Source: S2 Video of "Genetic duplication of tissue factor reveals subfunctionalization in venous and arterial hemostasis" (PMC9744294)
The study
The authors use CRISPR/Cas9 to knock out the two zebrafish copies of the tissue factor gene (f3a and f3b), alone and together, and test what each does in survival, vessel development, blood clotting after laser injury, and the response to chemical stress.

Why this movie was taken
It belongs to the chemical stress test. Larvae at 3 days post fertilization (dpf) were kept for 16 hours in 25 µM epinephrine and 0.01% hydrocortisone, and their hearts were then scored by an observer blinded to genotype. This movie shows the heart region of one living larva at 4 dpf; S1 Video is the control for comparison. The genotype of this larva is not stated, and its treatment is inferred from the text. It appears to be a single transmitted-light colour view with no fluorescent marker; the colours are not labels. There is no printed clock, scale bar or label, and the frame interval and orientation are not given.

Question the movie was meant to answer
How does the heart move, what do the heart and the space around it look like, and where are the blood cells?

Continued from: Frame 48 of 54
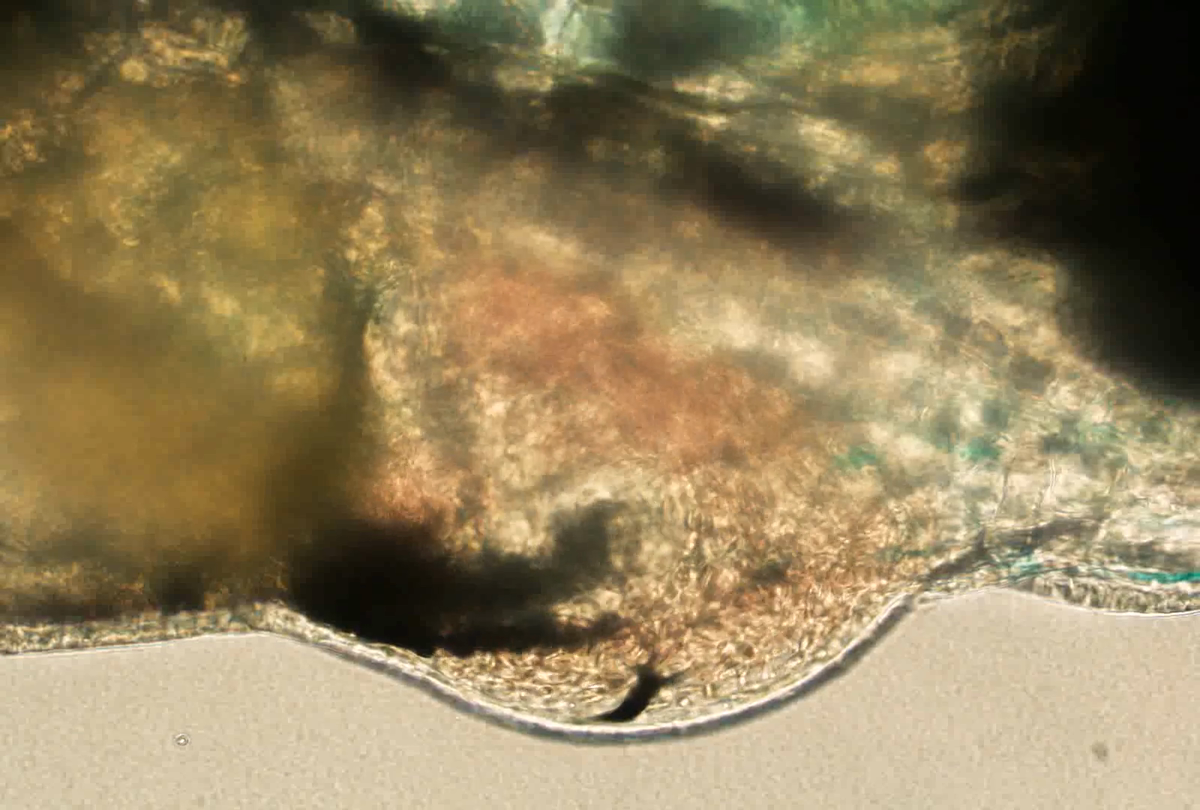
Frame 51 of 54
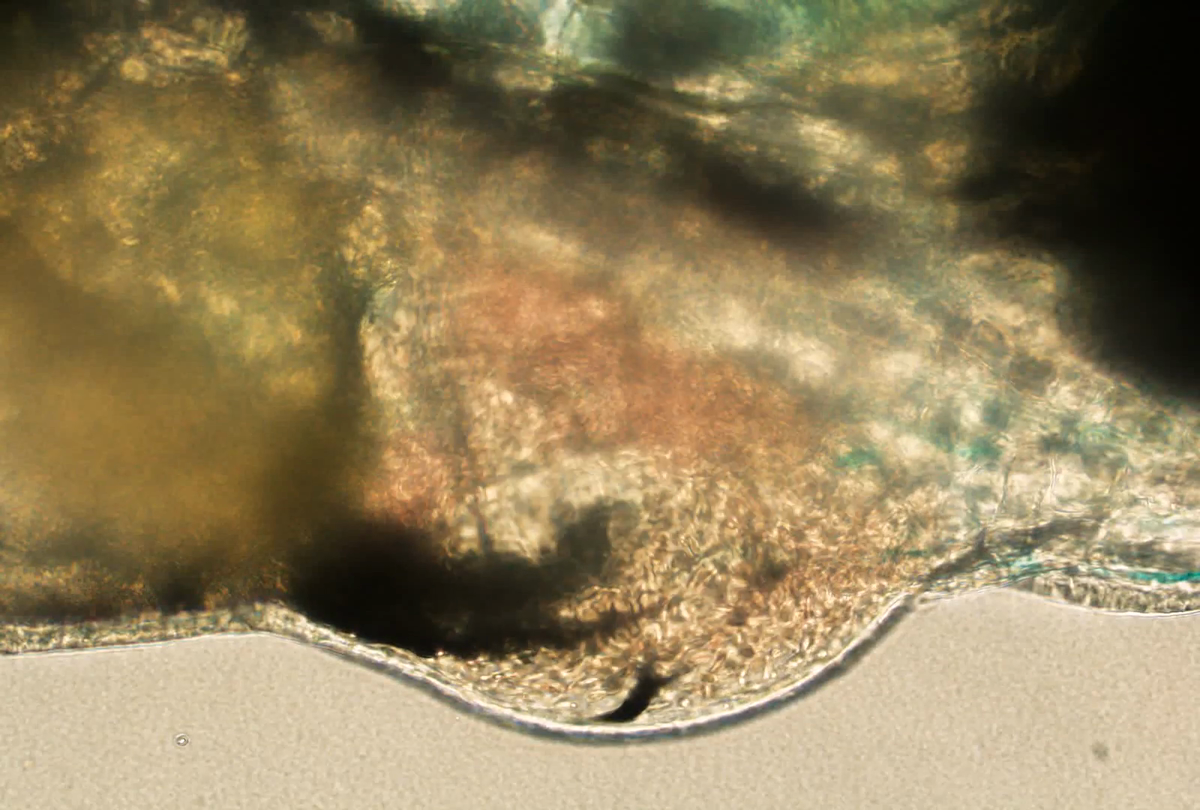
The heart wall finishes its sixth push and recovers, closing another out-and-back movement. The smooth cap on the head-facing side of the pigment's inner tip holds for one frame, then narrows and breaks into grain as oval cells close in and fill the cleft above the pigmented prong. Cells that lay lengthwise along the cap's edge now point in many directions, as expected of loose, unclotted red cells once the wall stops pressing on them. They also drift back toward the yolk, undoing much of their headward run.

The pale, cell-poor arch spreads toward the yolk and meets the fold, as in the fourth and fifth recoveries, which supports a tethered wall retracing its path. A dark strand beneath the arch lies in line with the fold, so the short strands I described separately may include the fold's lower end.

Hemoglobin tint again creeps into the pale granular tissue after withdrawal, with fine streaks deeper in. This could be blood returning or a change of focus, but the main tinted region shows no ejection.

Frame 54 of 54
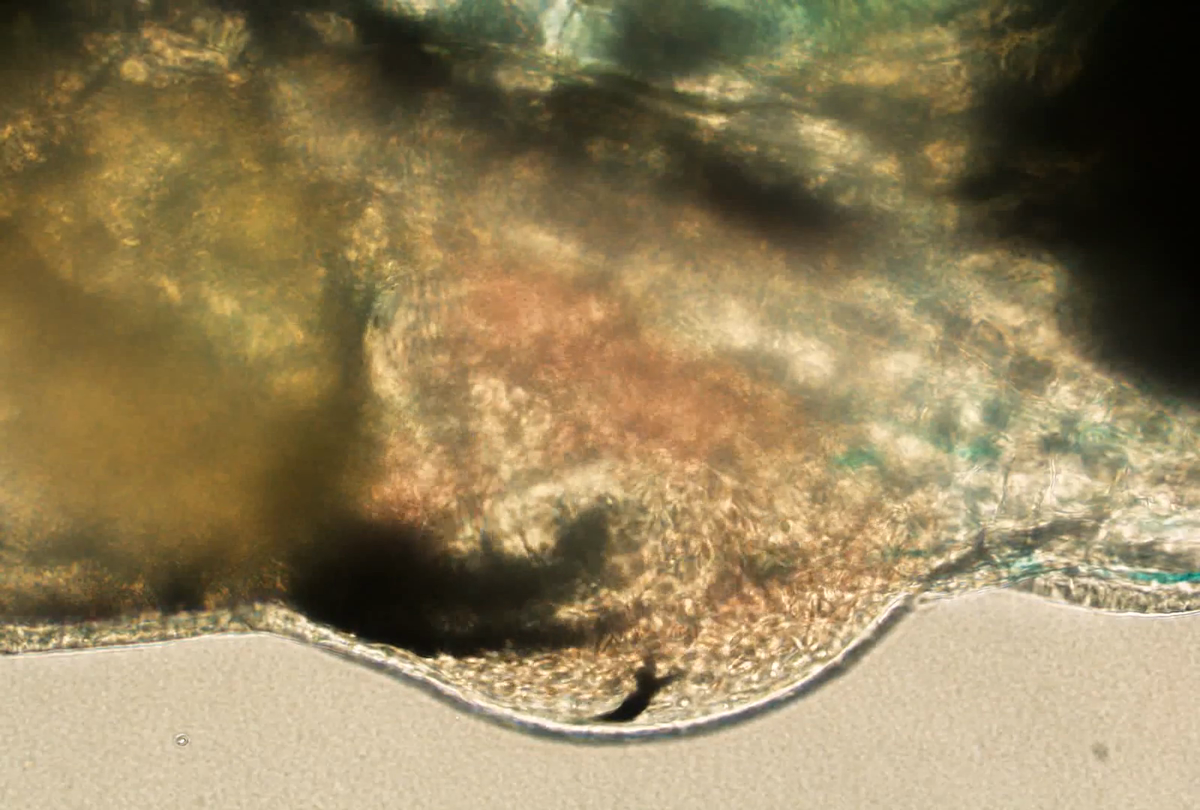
The heart begins a seventh beat just before the movie ends. The arch is near its full width in the first frames. Then, in one frame, the head-facing edge of the oval-cell crowd snaps toward the pigment, taking nearby cells with it, while the pigment's inner tip leans headward. The arch continues to narrow into the last frame, so the heart is caught partway through contraction rather than at rest. Oval cells occupy the arch's head-facing side. This opening step is part of every cycle, the largest single displacement in it, and comes two to four frames before the spreading of the pale cap.

Hemoglobin tint spreads in patches toward the head-facing body wall as the edge pulls away. Across the movie, six complete pushes recur every 8.5 frames and rock mobile cells to and fro. These are most likely red cells, at least partly in the pericardial space, but some may lie in a dilated chamber. The deep tinted region never visibly empties, so effective pumping remains unshown. This movie alone cannot assign the cause to stress or genotype.

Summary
A zebrafish larval heart normally moves blood from atrium to ventricle inside a pericardial sac of clear fluid. Here the pericardial region bulges ventrally, and mobile oval cells, probably nucleated red cells, pack it almost to the body wall from frame 1.

The heart beats regularly, once every 8.5 frames, with six complete pushes (about frames 5, 14, 22, 31, 40 and 48); without a clock this is not a heart rate. Each beat has an order. The head-facing edge of the cell crowd first snaps toward the pigment (frames 1 to 2, 10 to 11, 18 to 19, 26 to 28, 35 to 36, 44 to 45 and 52 to 53), the largest step of the cycle. The pale arch narrows, a fold near the yolk darkens, and a pale cap spreads headward. The arch then widens over three to four frames. The body wall and yolk hold still.

Cells ahead of the cap run headward together for about two frames and then come back. After one beat they lie close to their earlier places, and over the next few beats the pattern is lost, so they are rocked and slowly mixed, with no one-way stream seen. The deeper hemoglobin-tinted region changes little in extent or tint.

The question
Partly answered. The heart beats regularly, shown best by frames 9 to 18, 35 to 43 and 44 to 52, but rate in time, chamber identity and output cannot be read. The surrounding region is swollen and crowded with cells throughout. The oval cells are most likely red cells, and those outside the moving edge are probably in the pericardial space. Those inside it could be in a dilated chamber, since no complete wall can be traced. More blood lies deeper and beside the yolk.

The control movie looks different. Its ventral outline is not swollen, the space beside the heart has no crowd of free cells, and two compact chambers redden and pale alternately once every 10 frames. The tint in each control chamber swings by about 3%; in the deep tinted region here it swings by about 0.2%. If both were filmed at the same speed, this heart beats slightly faster, so slowing or irregular rhythm is not the visible defect. One larva of unstated genotype cannot assign a cause.

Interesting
1. The arch narrows while the head-facing region widens, so two parts of the heart move partly out of step. In other zebrafish larvae atrium and ventricle contract alternately [PMC8771564], and this may be the same, or one chamber swinging as it contracts. Confidence is low to moderate. High-speed imaging with a myocardial reporter, or calcium imaging, would separate them.

2. The crowded cells still change places over a few beats. If they have bled into the sac, they have not formed one solid clot, perhaps because of defective clotting, clot breakdown or constant rocking. I am fairly sure they move and unsure why. Red cell and endothelial reporters would locate them; labelled fibrinogen in genotyped larvae would test clotting.

3. A regular beat comes without visible emptying of the deep tinted region. That blood may be nearly stagnant, for example pooled in the sac or a large vein rather than in a working chamber, or overlying tissue may hide flow. Confidence is low. Tracking labelled red cells in the chambers and trunk vessels, or injecting a tracer into the circulation, would measure flow and leakage.

